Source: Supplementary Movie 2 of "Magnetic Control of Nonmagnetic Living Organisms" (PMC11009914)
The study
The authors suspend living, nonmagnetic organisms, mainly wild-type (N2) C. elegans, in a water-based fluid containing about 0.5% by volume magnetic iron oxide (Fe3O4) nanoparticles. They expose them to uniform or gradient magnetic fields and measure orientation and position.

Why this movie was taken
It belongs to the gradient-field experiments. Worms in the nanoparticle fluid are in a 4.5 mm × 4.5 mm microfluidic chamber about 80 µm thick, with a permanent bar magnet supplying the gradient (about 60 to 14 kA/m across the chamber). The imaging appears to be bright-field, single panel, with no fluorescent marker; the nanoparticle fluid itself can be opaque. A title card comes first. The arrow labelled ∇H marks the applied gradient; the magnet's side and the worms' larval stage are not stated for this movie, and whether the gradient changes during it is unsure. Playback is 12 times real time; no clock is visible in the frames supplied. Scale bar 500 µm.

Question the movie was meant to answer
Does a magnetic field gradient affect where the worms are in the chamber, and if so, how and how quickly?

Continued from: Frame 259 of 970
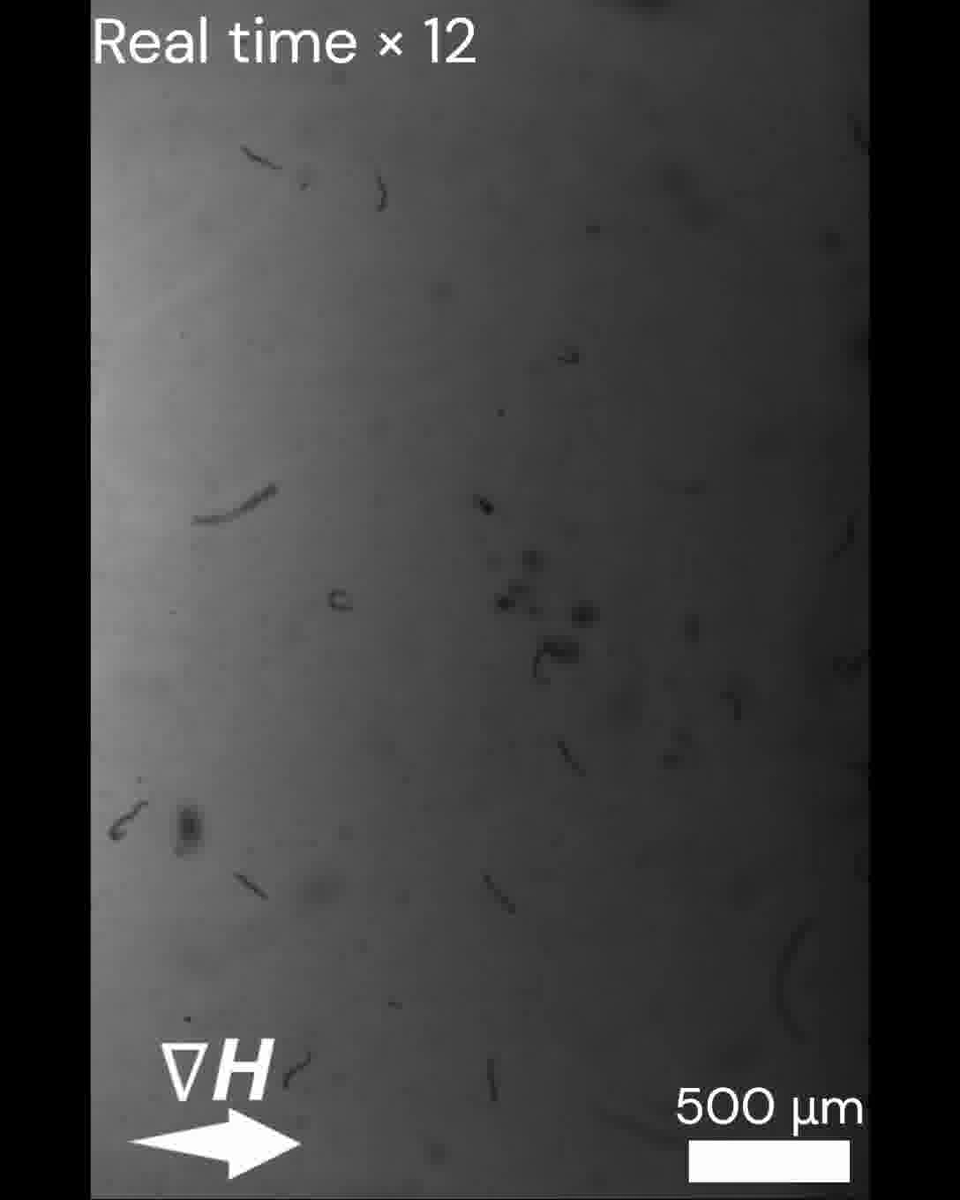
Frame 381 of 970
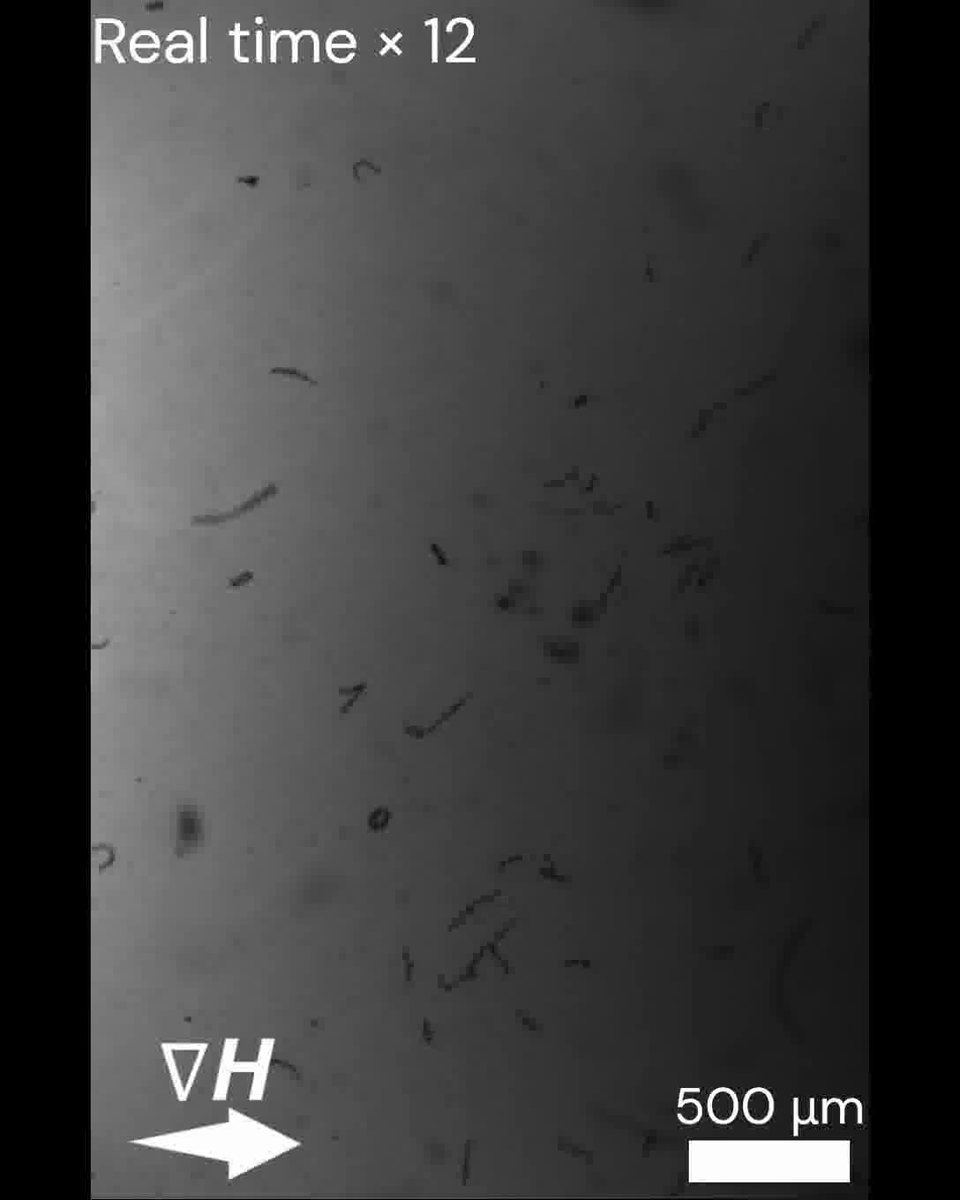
The worms now move together against ∇H, as negative magnetophoresis predicts if the arrow points toward stronger field. The turn is abrupt: just after this interval opens, nearly all worms already in view reverse and drift at about 7–8 µm per frame, near the arrowhead side and far from it alike. All of the roughly twenty that can be followed for long enough end nearer the weak-field side, typically by about 600 µm. More worms stream in from the arrowhead side, first as tangled clusters at its edge, then as looser bands whose leading parts move roughly 0.8–1 mm toward mid-chamber. They probably come from the unseen part of the chamber.

Loops, hooks and near-straight bodies at mixed angles all advance, so an outside push probably sets the group's direction while muscle-driven bending reshapes individuals. The fluid's rapid brightness change stops just as the worms turn, so the earlier jump with the arrow was probably a brief start-up flow.

Objects that do not bend help separate push from behaviour. The compact dark body keeps its outline and goes about 700 µm against ∇H, nearly as fast as the worms, and about 1 mm sideways. A much smaller fragment low in the chamber drifts only about 250 µm the same way, and a tiny speck creeps about 130 µm with ∇H. One uniform current would not do all three; a push that grows with volume, over weak uneven flow, could. The thick bodies stay fixed.

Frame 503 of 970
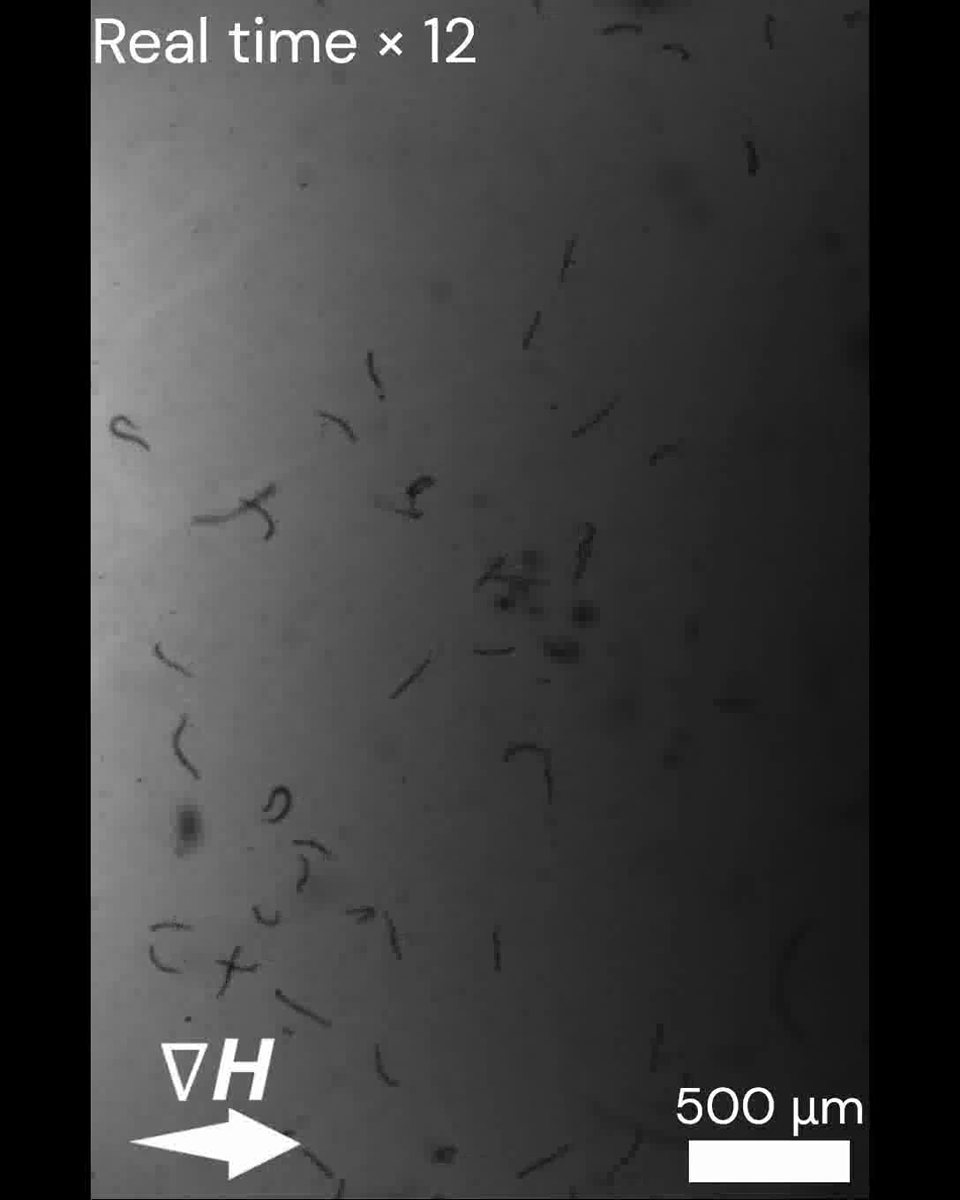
The gradient keeps moving the worm population toward the weaker-field side, assuming ∇H points toward stronger field, though more slowly than at first, at about 3–5 µm per frame on average. The lower group goes roughly 0.7–0.9 mm against the arrow and the middle group a similar distance at its leading edge. Their worms spread apart and change curvature as they go, so muscle contraction reshapes each animal while the outside push sets the shared direction. The lower group's leading part seems to slow, which would fit a weaker push farther from the magnet, though mixing worms make tracking approximate.

One ring-like worm in the lower left becomes a compact dark dash, then apparently opens into a wavy animal as it drifts, so it was probably coiled or tilted. The upper compact body behaves differently: it holds one rigid outline until it leaves view, while bending worms change shape within a few frames. It is therefore probably passive debris. It still drifts against the arrow at about 5 µm per frame, so the drift does not require steering by the worms. Its upward path means residual flow or a sideways part of the push also acts.

Fewer worms are visible toward the arrowhead, although darkness there may hide some. The thick bodies stay fixed.

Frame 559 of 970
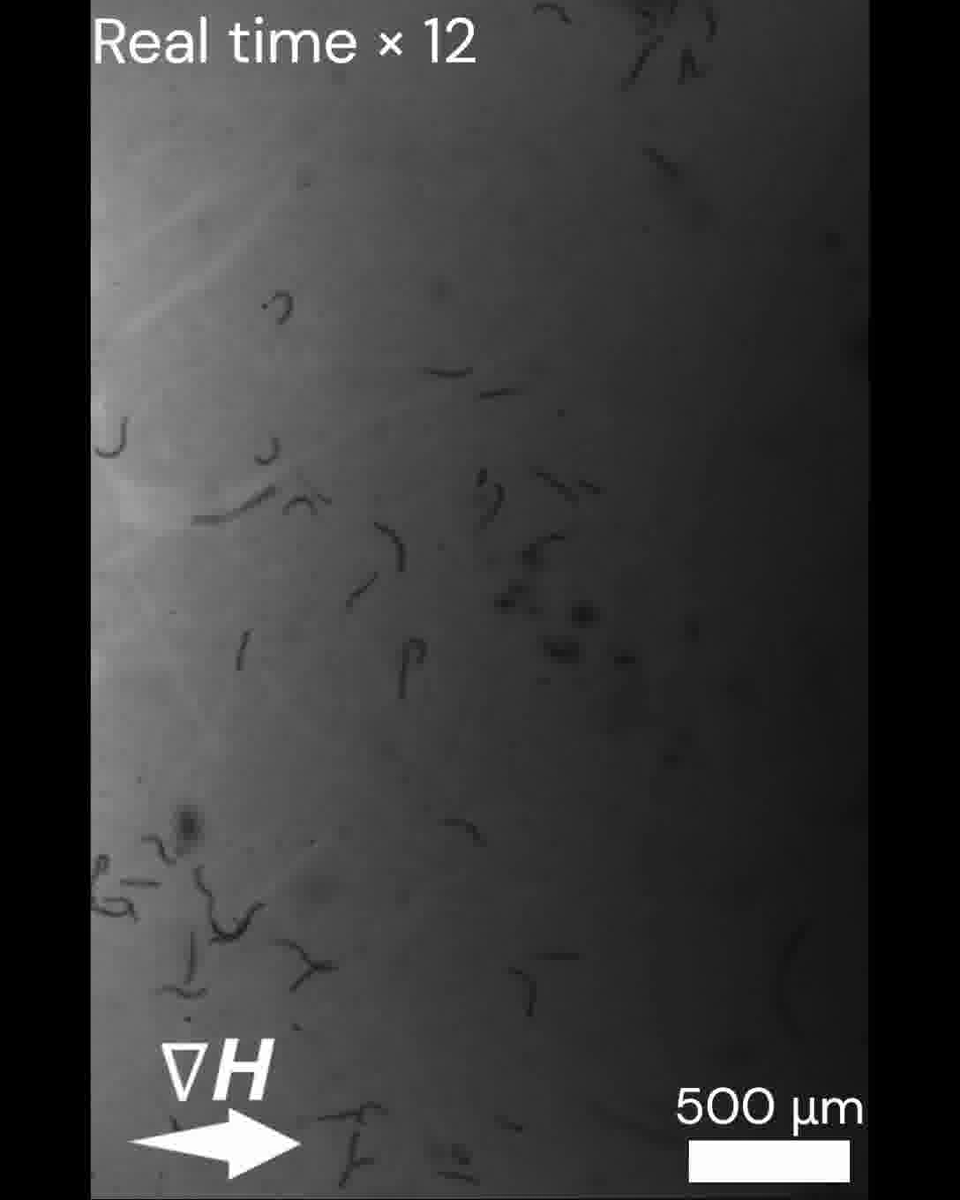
The worms keep drifting toward the weaker-field side, but the leaders slow and the lower group bunches up. Worms above mid-chamber move about 200–300 µm against ∇H, while one nearer the arrowhead side, at the top, covers roughly 350 µm. That difference fits a stronger magnetic push closer to the magnet, though few animals can be followed and their own swimming contributes. Several also travel up or down by 200–400 µm, so propulsion or residual flow still adds sideways motion.

Around the lower-left clump, trailing worms catch slower ones, tangle briefly, then partly separate. All still bend between C, S and loop shapes, so contact probably explains the tangles better than paralysis does. One worm near the weak-field edge comes back into view and then flexes with little net travel, supporting the earlier hint that the push fades there. The fluid on that side begins to darken late in the interval, so it is not obviously losing nanoparticles, and depletion there is a poor explanation. A nearby chamber wall remains possible.

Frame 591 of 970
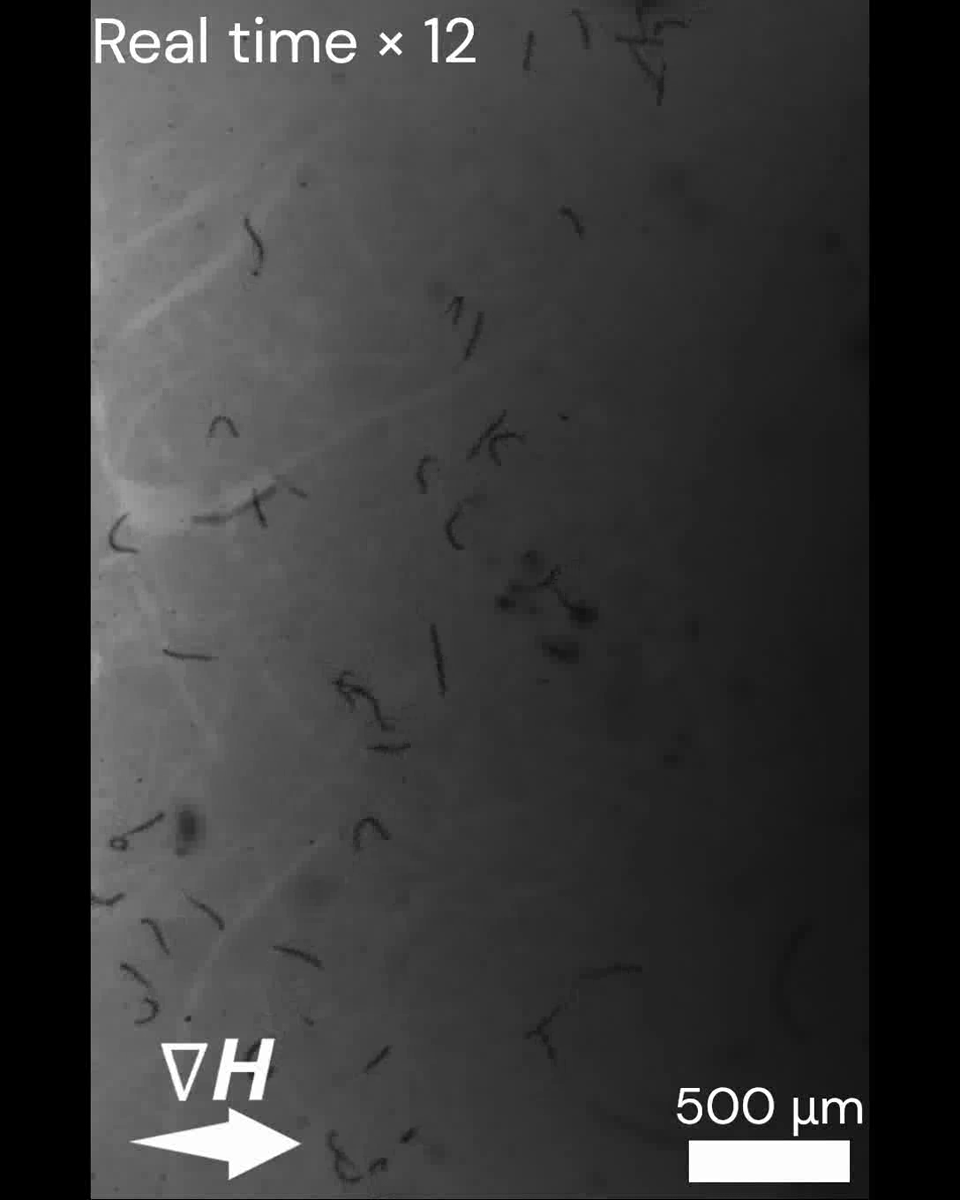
The magnetic push still biases the population toward weaker field, but swimming now sets the paths of many animals. A worm left of mid-chamber drifts about 170 µm against ∇H at a fairly even pace while switching between C, straight and hook shapes, and several worms above the central clumps shift roughly 200 µm the same way. Near the arrowhead side, one covers about 270 µm, again hinting that the push is stronger there.

One longer worm does the opposite: it travels about 350 µm downward and slightly with ∇H, mostly along its own body axis, so its propulsion probably overcomes the push. This goes against my prediction that larger animals would drift faster.

The lower tangle breaks up, and at least one of its worms moves about 200 µm back toward the arrowhead. Worms touching the lower-left clump pass around it and come free, which supports brief contact rather than lasting adhesion. Near the weak-field edge, movement is mostly sideways, consistent with a faded push.

The fluid around these worms is changing too. It darkens on the weak-field side while bright patches and lines within it barely dim, which points to more absorbing fluid rather than a dimmer lamp. Nanoparticle-rich fluid is probably spreading back there, so slow flow may add to the mixed paths.

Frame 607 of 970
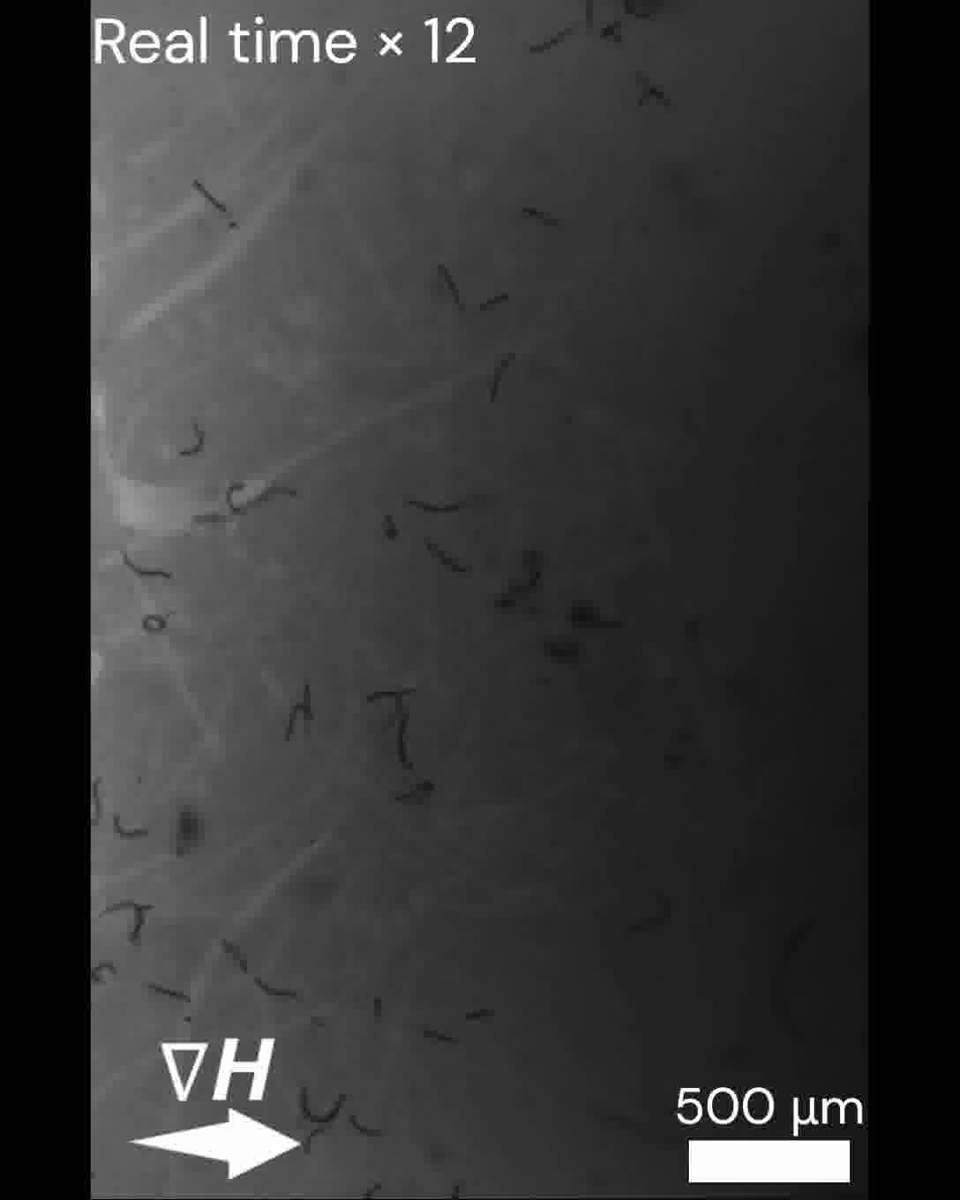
The push toward weaker field persists as a slow bias, on which each worm's swimming adds a path of its own. Above mid-chamber, several animals still drift about 90–120 µm against ∇H while changing shape. Toward the arrowhead side, a pair crossing low in the chamber goes roughly 200–300 µm the same way and then separates, again fitting a stronger push near the magnet.

The bias does not govern every animal: a worm near the lower tangle travels about 140 µm with ∇H, and a faint one nearer the arrowhead does much the same, both also climbing. Self-propulsion or residual flow could explain this.

The longer worm continues downward about 200 µm but now slips against ∇H by roughly 100 µm, so its earlier resistance was probably brief, self-propelled travel.

Near the weak-field edge, a straight worm flexes and coils into a ring. Most neighbours there bend with little net travel, suggesting active animals held near where the push fades.

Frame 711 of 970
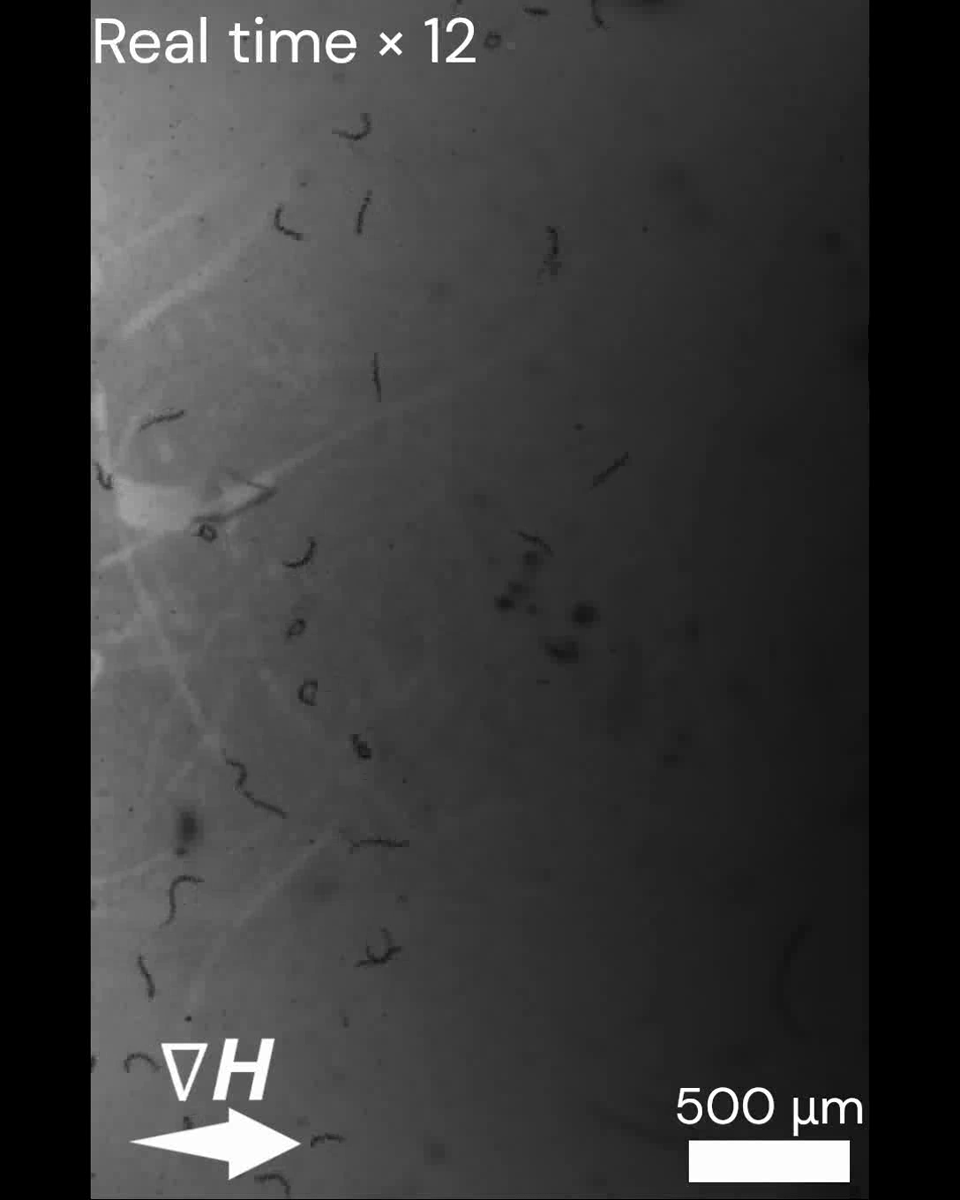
The shared drift against ∇H is now weak enough that swimming largely scatters the worms. One animal level with the space above the central clumps appears to go the other way: it advances along its own body axis, then turns upward, gaining roughly 300 µm toward the arrowhead. Others still slip toward weaker field, including a coiled one by about 130 µm late in the interval, so the push probably persists as a bias.

Few worms now lie on the arrowhead side, which suggests that the arriving stream is nearly spent, though darkness may hide some. The lower weak-field edge has also thinned rather than filled, probably because animals swam or drifted out of view. That weakens my suggestion that worms are held there.

The weak-field fluid becomes darkest near the middle of the interval and then starts to clear, so the nanoparticle fluid is still moving or redistributing. A flow that changes with it could help blur the shared drift.

Several worms form rings or compact coils at the end, against one clear ring before. Deep bending, turning or tilting could cause this; frequent shape changes argue against paralysis.

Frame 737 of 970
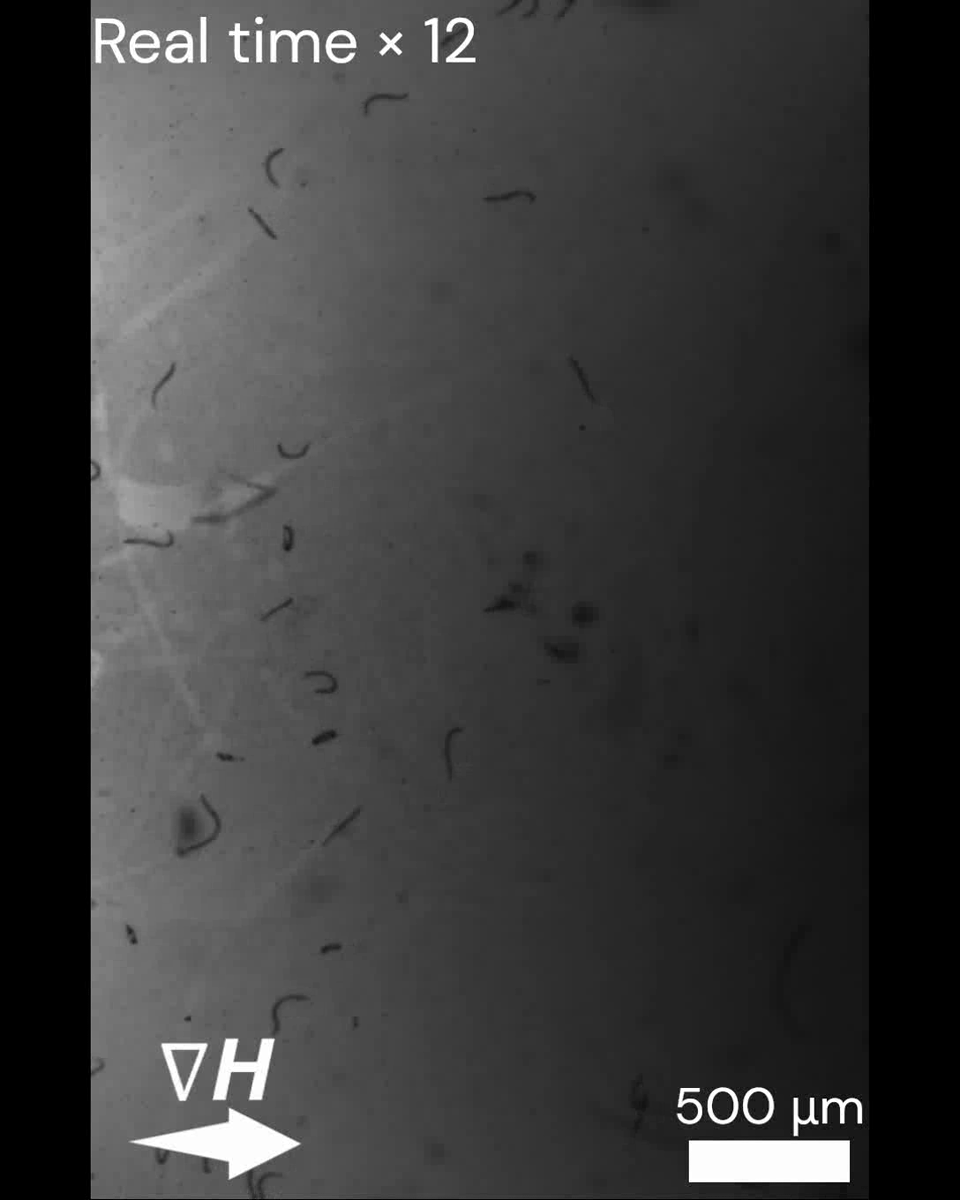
The worms are still biased toward weaker field, but swimming now produces opposite movements among close neighbours. One animal above mid-chamber drifts steadily about 260 µm against ∇H while also moving down, and two that were crossing low in the chamber separate and both move about 150–290 µm the same way. Yet two worms starting between that pair and the centre travel roughly 230–250 µm with ∇H. A purely uniform flow would not split neighbours like this, so self-propulsion probably carries those two.

Rings and compact coils prove to be passing postures: the coiled animals left of centre open into C or straight shapes, then shorten to dark dashes, with little net travel. A bent worm seen edge-on would look like a dash, so their bending planes probably tilt; this weakens any idea of growing distress.

One worm curls around the lower-left clump and lingers. A faint worm flexing low on the arrowhead side shows that darkness does hide animals, so the apparent emptying there is uncertain.

